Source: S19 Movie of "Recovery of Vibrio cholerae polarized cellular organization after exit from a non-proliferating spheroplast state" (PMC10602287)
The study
V. cholerae, normally a curved rod, becomes a non-proliferating, wall-deficient sphere (spheroplast) when incubated with L-arabinose. The authors wash the L-arabinose away and use live video-microscopy to follow cell shape and the location of proteins for wall synthesis, cell division and chromosome management.

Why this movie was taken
It belongs to a set on cell division proteins. The cells (strain AGV4, N16961 derivative) carry FtsZ-RFPT, a partially functional red fluorescent fusion of the tubulin-like protein that forms the division ring, made at low level from an extra chromosomal copy alongside untagged normal FtsZ. Cells were treated with L-arabinose for hours, washed, and placed on minimal-medium agarose pads at 30°C without drug. Three panels appear to show, left to right: bright-field (one image reconstructed from a focal stack), FtsZ-RFPT fluorescence (red, single focal plane), and a merge with bright-field apparently in blue. One frame every 5 min, 150 frames; no clock or scale bar is visible.

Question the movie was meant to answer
Where is FtsZ in the cell over time after L-arabinose removal, and how does its distribution relate to any changes in cell shape?

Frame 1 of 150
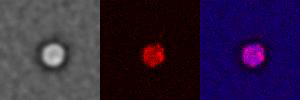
This V. cholerae cell has lost the shape its wall normally imposes: L-arabinose has left it a wall-deficient spheroplast, and its outline is round, with no long axis, poles or constriction. In a growing curved rod, the peptidoglycan wall bears turgor and holds the shape. FtsZ, a GTP-binding tubulin homologue, polymerises under the membrane at midcell and recruits the enzymes that build the septum. Work in rods of various species shows that nucleoid occlusion and pole-based systems such as Min help place this ring, so a sphere offers few of the usual geometric cues. With the drug washed out, the experiment asks whether FtsZ can organise again, and whether it does so before, during or after any change in shape.

At present FtsZ-RFPT fills most of the cell, with uneven, brighter patches near one edge but no clear band or ring. Most of the fusion is therefore probably dispersed as subunits or short polymers; the patches could be small membrane-associated clusters, though noise in a single focal plane could also produce them. Because the fusion reports only part of the FtsZ pool, unlabelled filaments cannot be excluded. The cell is intact, but one frame cannot show whether it is growing.

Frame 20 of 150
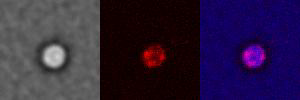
The spheroplast stays a sphere of about the same diameter for 95 min after the washout, long enough for a growing rod to divide at least once under favourable conditions. It has neither visibly grown nor regained an axis, so any wall repair under way has not yet changed its shape.

FtsZ-RFPT, meanwhile, remains unsettled. Its brighter patches appear at different parts of the edge from one time to the next, and by about 80-95 min they lie on opposite sides of the cell around a dimmer interior. FtsZ may be forming short-lived clusters at the membrane, probably through its anchors FtsA and ZipA, without a stable site for a ring. In other bacteria FtsZ subunits exchange within seconds, so 5-min sampling cannot tell moving clusters from ones that dissolve and re-form. The dimmer centre could reflect membrane recruitment or exclusion by the nucleoid, but a focus shift is also possible; two opposite patches do not establish a ring in cross-section.

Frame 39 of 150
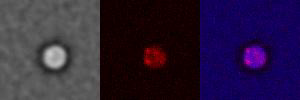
The spheroplast is still in its lag at 190 min: it remains round, with no bulge, axis or constriction. It has begun to enlarge very slowly, its cross-section gaining about 4% since 95 min, which is small but steady and beyond the scatter between frames. It has kept its membrane intact for more than three hours on drug-free medium, but whatever wall synthesis it has restarted is not yet directing growth.

FtsZ has not settled on a division site either. The opposite patches seen at 95 min did not last. FtsZ-RFPT spread over most of the cell again, with weak, changing patches whose blocky edges are partly compression, so the earlier pair was probably a transient cluster pattern or noise rather than a ring seen edge-on.

The FtsZ-RFPT signal is also dimmer, by about a fifth since 95 min and a third since the start. Photobleaching outpacing low-level synthesis is the simplest explanation. Earlier work drove FtsZ-RFPT from the arabinose promoter (PMC5353653); if this strain uses the same construct, washing out the L-arabinose would also stop the fusion being made. Dilution by growth cannot explain the loss at such a small size change. The dimming therefore does not show that the cell is losing its total, mostly untagged FtsZ.

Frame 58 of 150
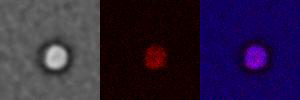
The spheroplast is starting to leave its lag. By 285 min it is about 12% longer than wide, against about 6% during the first 95 min, and this has held since roughly 235 min, so it exceeds measurement error. Its cross-section has grown about 4-5% since 190 min, and the gain is almost all along that one axis, while one flank looks slightly flatter. New envelope may be expanding unevenly, or one flank may be starting to draw in; there is still no bulge or constriction, and some flattening by the agarose cannot be excluded.

FtsZ still has no lasting assembly site. FtsZ-RFPT gathered in small patches at the cell edge at about 205-220 min and again, at a different part of the edge, at 270 min. By 285 min it is spread almost evenly through the cell. Because the patches recur at the periphery, short-lived membrane clusters are plausible, although noise and compression also shape the weak signal. A stable visible Z-ring therefore does not precede this first asymmetry. If the cell is elongating, the wall-elongation machinery, which in rods is guided by MreB, is a likelier driver than division, but neither is labelled here.

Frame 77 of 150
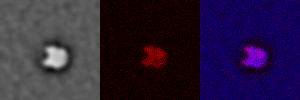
The spheroplast has left its lag, and its cytoplasm is folding around one side of the cell. That side flattens by about 315-330 min, turns concave by about 345 min and is a deep notch between two blunt lobes at 380 min, while the opposite side stays rounded. As the notch deepens, the area of bright cytoplasm falls by about 8%, yet a thin dark rim still follows the former round outline across the mouth of the notch until about 360 min. The outer envelope thus seems to stay while the cytoplasm draws back from it. In antibiotic-induced V. cholerae spheres, the periplasm condenses into one compartment that pushes the cytoplasm aside within a mostly circular outer membrane (PMC4401780). Sister movies with a labelled periplasm show the same flattening and notch, filled by the periplasmic marker. The cytoplasm here is therefore probably engulfing an enlarged periplasm, although neither compartment is labelled. A notch also forms in a sister cell kept in the MreB inhibitor A22, so this step does not seem to need MreB-guided elongation.

FtsZ-RFPT fills the body and both lobes. It brightens along one lobe's edge at 365 min, but forms no lasting band at the notch. A visible Z-ring therefore neither precedes nor marks this indentation, arguing against ordinary division, though untagged or out-of-focus FtsZ could be missed.

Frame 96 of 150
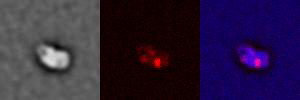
The cell closes its cytoplasm around the notch and regains a long axis, and FtsZ finds its first lasting assembly site. From about 410 to 475 min the two lobes lengthen and draw together, so the notch shrinks to a dark pocket inside that end. In a sister movie with labelled periplasm, the enclosed dark pocket coincides with the periplasmic marker, so the cell has probably engulfed its enlarged periplasm. The cell becomes about one and a half times longer than wide, and wall synthesis is probably now directing growth.

FtsZ-RFPT is still diffuse at 415 min, but at 420 min a bright focus appears on one long side, away from the notch. It stays within a small area through 475 min while signal elsewhere thins, suggesting recruitment of dispersed FtsZ; its display is near saturation, so changes in its brightness cannot be read. From about 455 min a faint dark patch develops in the cell right beside the focus, and by 475 min a shallow concavity lies roughly opposite. FtsZ therefore marks this place before the envelope visibly changes there, as an arc starting a septum would, although a non-productive aggregate of the fusion remains possible; no full band or division is visible. The first deformation preceded visible FtsZ assembly, which accompanies elongation.

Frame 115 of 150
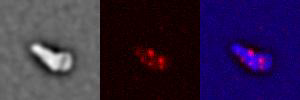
The cell is rebuilding a rod from one end and may be building a septum near the other. Between 475 and 570 min the end with the dark pocket narrows into a straight protrusion of roughly even width, and the pocket is gone by about 540 min. Wall synthesis there is probably now guided along an axis by MreB; in a sister movie, a sphere kept in the MreB inhibitor A22 closes a pocket but never makes a rod.

In the broad end, the faint dark patch beside the FtsZ focus becomes a line across the full width by about 540 min, with a slight dent at one edge by 570 min. FtsZ-RFPT was there first: its focus moved toward the opposite long side by 505 min, along the line's path, then settled on the line itself. It is dimmer from 515 min on but remains a distinct local peak there in every frame to 570 min. An off-centre FtsZ arc building a septum fits, but a membrane fold or cytoplasmic gap could also make the line; the two parts remain joined.

From about 520 min FtsZ also gathers at the base of the new protrusion, where foci appear now on one edge, now on the other, and at times outshine the first site. By 570 min one lies at the edge there. FtsZ thus works at two places, with no narrowing yet at this second one.

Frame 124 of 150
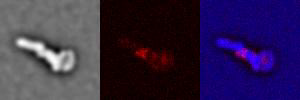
The cell is now probably attempting division where the new rod meets the older, irregular body, and here FtsZ comes before the shape change. The edge focus seen at 570 min gains a partner by 585 min, so two FtsZ-RFPT spots span the cell until about 605 min, as expected of a ring viewed from the side. The outline there is still nearly smooth at 590 min. The spots merge into a patch or short band by 610 min while that site dents, then narrows into an offset kink. FtsZ may be recruiting septal wall synthesis, although bending at a weak junction could contribute; the two parts have not separated.

Elongation speeds up, making the whole cell about 40% longer in 45 min, mostly through the narrow rod. That corresponds to a doubling time near 90 min, close to the roughly 80 min of growing V. cholerae in minimal medium (PMC5353653), so growth has essentially recovered. A straighter rod with regular width may give FtsZ better placement cues.

In the old body, the line widens into an oval whose centre becomes almost as pale as the surrounding medium. FtsZ-RFPT stays on it, weakening at about 600-610 min and recovering by 615 min. This could be a slow cleft opening between two limbs or a fluid-filled pocket; division there remains possible but unproven.

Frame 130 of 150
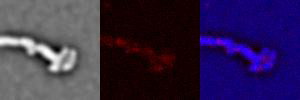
The cell is probably finishing its division at the kink, and FtsZ is already at a new site in the rod. FtsZ-RFPT stays banded at the kink until about 625 min while the neck there narrows. By 630 min that band has gone, leaving a spot on the rod's end beside the neck, and a focus already lies part-way along the rod. FtsZ could therefore leave before the neck has fully parted. A dim bridge or close contact remains, so separation is unproven.

The rod's end beside the neck grows a short side stub, probably because the wall there closed or grew unevenly. The rod elongates steadily until its tip reaches the edge of the field at about 640-645 min, and the segment behind the neck lengthens slightly.

The new FtsZ focus keeps its place in the rod from 630 to 645 min, moving only as the rod is pushed outward, and it is dimmer but still distinct at 640-645 min. Around then a shallow narrowing becomes clearer near it, so this is probably the next division site. The spot on the stub recurs at 640 min; in V. cholerae, FtsZ stays at the new pole after division (PMC5353653).

The old body's pale oval also keeps a local FtsZ-RFPT peak throughout, without a clear band.

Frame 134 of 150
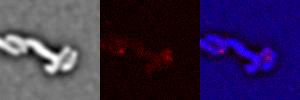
The cell has now almost certainly divided at the site FtsZ has marked since 630 min. At 650 min FtsZ-RFPT forms the sharpest focus yet seen in this rod, exactly at the deepening narrowing. By 655 min the rod has broken there, and the two new ends have slipped past each other, so the outer rod lies alongside the short segment. FtsZ therefore marks the site before separation, as expected if it directs septal wall synthesis. Growth against the agarose probably loaded the thin junction, so the final parting was abrupt.

From 655 to 665 min FtsZ-RFPT persists weakly where the outer rod's new pole meets the short segment's stub. FtsZ is known to stay at the new pole after division in V. cholerae (PMC5353653), and both of these ends are newly made, although overlapping cells blur which one carries the signal. Both pieces keep their shape, which suggests that their new poles are sealed.

At the older kink, the segments still touch but pivot, so that separation remains unproven. The segment behind it is still lengthening and bowing. In the old body, FtsZ-RFPT stays concentrated over the pale oval in every frame rather than flickering, while the two limbs on either side of it grow more distinct at their outer end; no new constriction is clear.

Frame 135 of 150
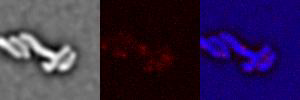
The cell has now parted at the older kink as well, settling the separation left unproven at 665 min. By 670 min the bowed segment's end has slipped past the short segment, and the two lie side by side with the outer rod, so the short segment appears to be a separate small rod. FtsZ-RFPT lost its band there by about 630 min, so the pieces came apart roughly 40 min later. FtsZ probably helped build the septum and left, while final closure or splitting of the shared wall took longer. Growth within the crowded chain probably supplied the sudden push. The new blunt ends hold their shape, which suggests sealed poles.

FtsZ-RFPT now forms a focus near the middle of the bowed segment, where signal was only weak before. This could be a next division site, but there is no clear narrowing and one frame cannot show persistence. The old body's FtsZ cluster has dimmed but still sits over the pale oval, where it remains the strongest signal in that body.

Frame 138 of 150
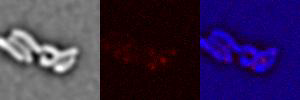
The bowed segment is now dividing at the site suggested at 670 min. FtsZ-RFPT stays there at 675 min while the outline is still almost smooth, then tightens into its brightest spot at 680 min, just as a narrow kink appears at the same place. By 685 min the neck is sharper and the focus has gone. This again fits FtsZ guiding septal wall synthesis and leaving before the poles part. The halves still touch, so separation is unproven; growth and bending probably deepen the kink.

The portion still joined to the old body arches toward its hooked lobe, nearly enclosing a gap, while one arm of the old body extends outward. The recovering cell thus produces regular rods from one side while its original body stays misshapen. As the neck loses FtsZ, the signal over the old body's pale oval, faint at 680 min, becomes bright again, and weaker foci appear beside the hook and on the arm. Redistributed subunits could explain this; the oval is an established FtsZ site, but one frame cannot show that the others are division sites. A separate cluster near the ends of the paired rods fades by 680 min without a constriction.

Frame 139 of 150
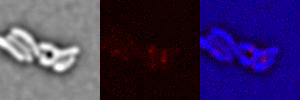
The bowed segment has now parted at its kink, the third separation in this lineage. By 690 min the rod-side half has slid past the neck, and its free end lies across the mouth of the arched portion still joined to the old body. FtsZ-RFPT peaked at this site at 680 min and had gone by 685 min, so parting followed FtsZ loss by about 5 min, against roughly 40 min at the older kink. Septal closure probably finished after FtsZ left, and growth of the crowded rods then pushed the poles apart suddenly. Both new ends keep their shape, as sealed poles should.

FtsZ-RFPT is now concentrated on the old-body side, in two short elongated signals. A weak spot on the arch at 685 min has strengthened where the arch meets the old body; the brighter signal lies across the oval between the arm and lower lobe, where FtsZ has long been present. Both could be arcs at division sites, but neither has a clear constriction. The arch and hooked lobe still nearly enclose their gap.

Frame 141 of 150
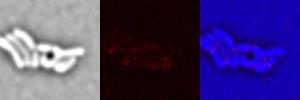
The rods and old body keep dividing. At 690 min one FtsZ-RFPT focus lay where the arch joins the old body. It had largely gone by 695 min, and by 700 min that junction has a clear notch, with the arch standing out as a short, blunt segment. FtsZ again marks a site before it visibly narrows, probably guiding septal wall synthesis; the parts still touch.

The rod-side half folds sharply by 695 min, leaving a short upright piece beside the arch. This could be a fourth separation or a bend at a weak junction. No distinct FtsZ focus appears there at 690 min, although FtsZ may already have left.

The other signal, across the old body's oval, rounds up into a cluster at 695 min and weakens and scatters by 700 min, leaving only a faint peak there. Because FtsZ has faded and returned at this site before, this need not mean that it has been abandoned. The old body's outward arm lengthens, probably by axis-guided wall growth. Weak FtsZ clusters persist near the paired rods' ends, perhaps as polar remnants, and a new focus lies part-way along the outermost rod at 700 min.

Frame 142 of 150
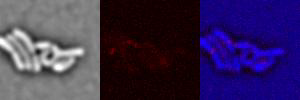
The rod-side half has probably parted from the arched portion, which would make the sharp fold seen at 695 min a fourth separation. By 705 min the upright piece lines up with the neighbouring rods, and a dark space separates most of it from the loop beside it, although contact at the top is not excluded. The arch bends closer to the old body, so their gap shrinks into a small loop. Growth and release of bending stress probably drive this rearrangement. Their junction still touches, so division there remains unproven.

FtsZ-RFPT persists at one spot part-way along the outermost rod of the stack, a possible new division site, but without a constriction. The cluster near the rods' ends has faded, and a short streak lies along the edge of the uppermost rod. In the old body, scattered signal has gathered again at the edge of the oval, on the side of the lower lobe. With signal this weak, neither the streak nor this cluster shows that a ring has formed.

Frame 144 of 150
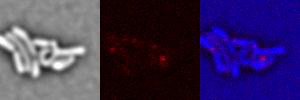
The outermost rod of the stack has begun to constrict at the FtsZ site noted at 705 min. FtsZ-RFPT stays as a compact spot there through 710 and 715 min, while the smooth bend at that place narrows and then shows a distinct notch between the two parts. The order again fits FtsZ recruiting septal wall synthesis, although bending against the neighbouring rods may sharpen the notch; the parts still touch.

The notch between the arch's short segment and the old body also deepens, with only weak FtsZ-RFPT nearby, as expected if the ring is already leaving. The upright piece slides until its end extends past the adjacent rods, supporting its earlier separation.

In the old body, the faint signal over the oval brightens at 710 min and condenses by 715 min into the strongest focus, between the outward arm and lower lobe. FtsZ is probably reassembling at the plane it has occupied on and off since the body first elongated, which favours a slow division site over a chance cluster; a long-lived aggregate of the fusion is still possible, because no constriction is clear.

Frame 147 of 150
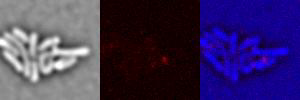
Two more rods have divided, and both again show FtsZ at the site before separation. In the outermost rod, the FtsZ-RFPT spot has largely gone by 720 min while the notched halves still touch; by 725 min the lower half has slipped alongside the upper, and a weak spot is again seen near the parting point, perhaps FtsZ at a new pole. In the uppermost rod, a weak spot lies at its bend at 720-725 min, a narrowing appears there by 725 min, and by 730 min the lower half has swung upright. FtsZ probably guided each septum, with stored bending and growth in the crowded stack snapping the last connection. The daughters fan out and keep their shape, consistent with sealed poles.

In the old body, the outward arm lengthens slightly. The FtsZ-RFPT focus between arm and lower lobe dims at 725 min but is compact again by 730 min, still on the oval where FtsZ has been found in almost every frame for hours. This favours a real, slow assembly site; without a clear constriction, an aggregate remains possible. The arch's short segment tilts away from the hooked loop, but its separation from the old body is still unproven.

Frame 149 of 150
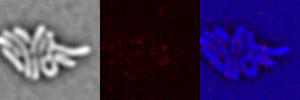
The arch's short segment has probably separated from the old body at the junction notched since 700 min. By 735 min it has swung beside the upright rod, which tilts outward, and a small rounded stub is left at the base of the outward arm. FtsZ-RFPT marked this junction at 690 min and faded before the notch appeared, so closure of the septum probably took much longer than the visible FtsZ phase. The sudden swing suggests release of bending stress; crowding hides whether a last contact remains.

The old body opens along its own FtsZ site in the same 5 min. The lower lobe's outer end comes free of the arm and swings away, so the oval between them opens into a wedge, while the hook curls into a nearly closed ring. The oval therefore behaves as a cleft between two limbs rather than a sealed pocket. The strong FtsZ focus that lay on it dims at 735 min, and by 740 min a faint spot lies on each limb. A slow division of the old body that FtsZ had marked in advance fits this order, but the limbs' inner ends still touch and crowding hides any last connection, so complete separation is unproven. From 735 to 740 min, shapes change little.

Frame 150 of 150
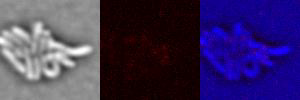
The rods are still growing and settling against one another, with no new separation visible by 745 min. The upright rod swings closer to vertical and the gaps beside it narrow, as expected when elongating cells push within a crowded cluster; some of the lost contrast may be defocus. The outward arm lengthens slightly, while the old body keeps its ring-shaped hook and lower lobe, so part of the original envelope has still not regained rod shape.

FtsZ-RFPT stays weak and diffuse, mainly near the arm base and lobe, on both sides of the opened cleft, without a band or clear constriction. Whether the arm and lobe are now separate cells remains unproven.

Over the whole recovery, visible FtsZ clusters were transient in the sphere and did not mark its first deformation. Once the cell elongated, one FtsZ site in the old body lasted about five hours before the cleft there opened, whereas foci in the new rods were brief: they usually marked sites before these narrowed and faded before or around parting. This supports a role in septation but does not prove it.

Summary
A wall-deficient *V. cholerae* spheroplast can return to proliferation by reshaping its envelope, rebuilding directed wall growth and then dividing; FtsZ probably organises septal synthesis at the new sites. After washout the sphere stayed nearly round for about 5 h, enlarging only about 10% in cross-section, with FtsZ-RFPT dispersed or in fleeting patches. From 315 to 475 min its cytoplasm folded around one side and closed over a dark pocket, probably engulfing an enlarged periplasm, without a Z-ring at the notch. At 420 min, as the cell elongated, the first lasting FtsZ focus appeared elsewhere; a dark line formed there from about 455 min and widened slowly. A regular rod then grew from one end (475-570 min), probably by axis-guided wall synthesis, and growth reached a doubling time near 90 min. Two FtsZ spots spanned its junction with the old body at 585-605 min, before it narrowed; the first clear separation came in the outer rod at 655 min and that junction parted by 670 min. Further divisions produced a crowded cluster of rods by 745 min, while part of the original body remained misshapen and opened along its old FtsZ site at 735 min.

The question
The movie answers this partly. FtsZ-RFPT is diffuse or transiently clustered in the sphere (frames 1-58) and does not mark the first deformation (frames 64-77). A focus appears at frame 85 as the cell elongates, and a local peak stays at that site in nearly every frame until its cleft opens (frames 147-148). In emerging rods, foci or short bands usually precede local narrowing and fade before or around parting (frames 118-134, 135-139 and 141-147). FtsZ thus appears tied to division rather than to the initial loss of roundness. A sister movie agrees: at 42°C a temperature-sensitive *ftsZ84* sphere still grows branches and tubes, but as long, apparently undivided filaments. Complete rings cannot be resolved: the fusion is partially functional and dim, its signal fades (its synthesis may stop after washout if it is driven by the arabinose promoter, as in PMC5353653), and one focal plane and 5-min sampling miss much. One cell shows association, not causation.

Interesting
1. FtsZ held one site in the old body for about five hours, while rod sites lasted tens of minutes or less. Septation across a wide, irregular body may be slow, or the fusion may aggregate there. I am sure of the persistence, less of a completed division. A membrane dye, photobleaching of cytoplasmic GFP across the cleft, and YGFP-FtsI at the same site would tell.

2. FtsZ loss preceded separation by about 5 min at one site but about 40 min at another. In growing *V. cholerae*, invagination to separation takes only about 10% of the cell cycle (PMC5353653), so the slow site, next to the old envelope, is the unusual one. Confidence is moderate because signal is weak. Amidase mutants and a membrane dye would separate septal closure from splitting of shared wall.

3. The notch and first pocket match periplasmic engulfment: sister movies show periplasmic marker filling the same shapes, and antibiotic-induced spheres condense their periplasm into one compartment (PMC4401780). A sister sphere in the MreB inhibitor A22 also closes a pocket but never forms a rod, so engulfment alone is not enough. Confidence is fairly high by analogy, as the periplasm is unlabelled here. The second, paler oval opened like a cleft, so it is probably different. FtsZ-RFPT with a periplasmic marker in the same cell would test both.

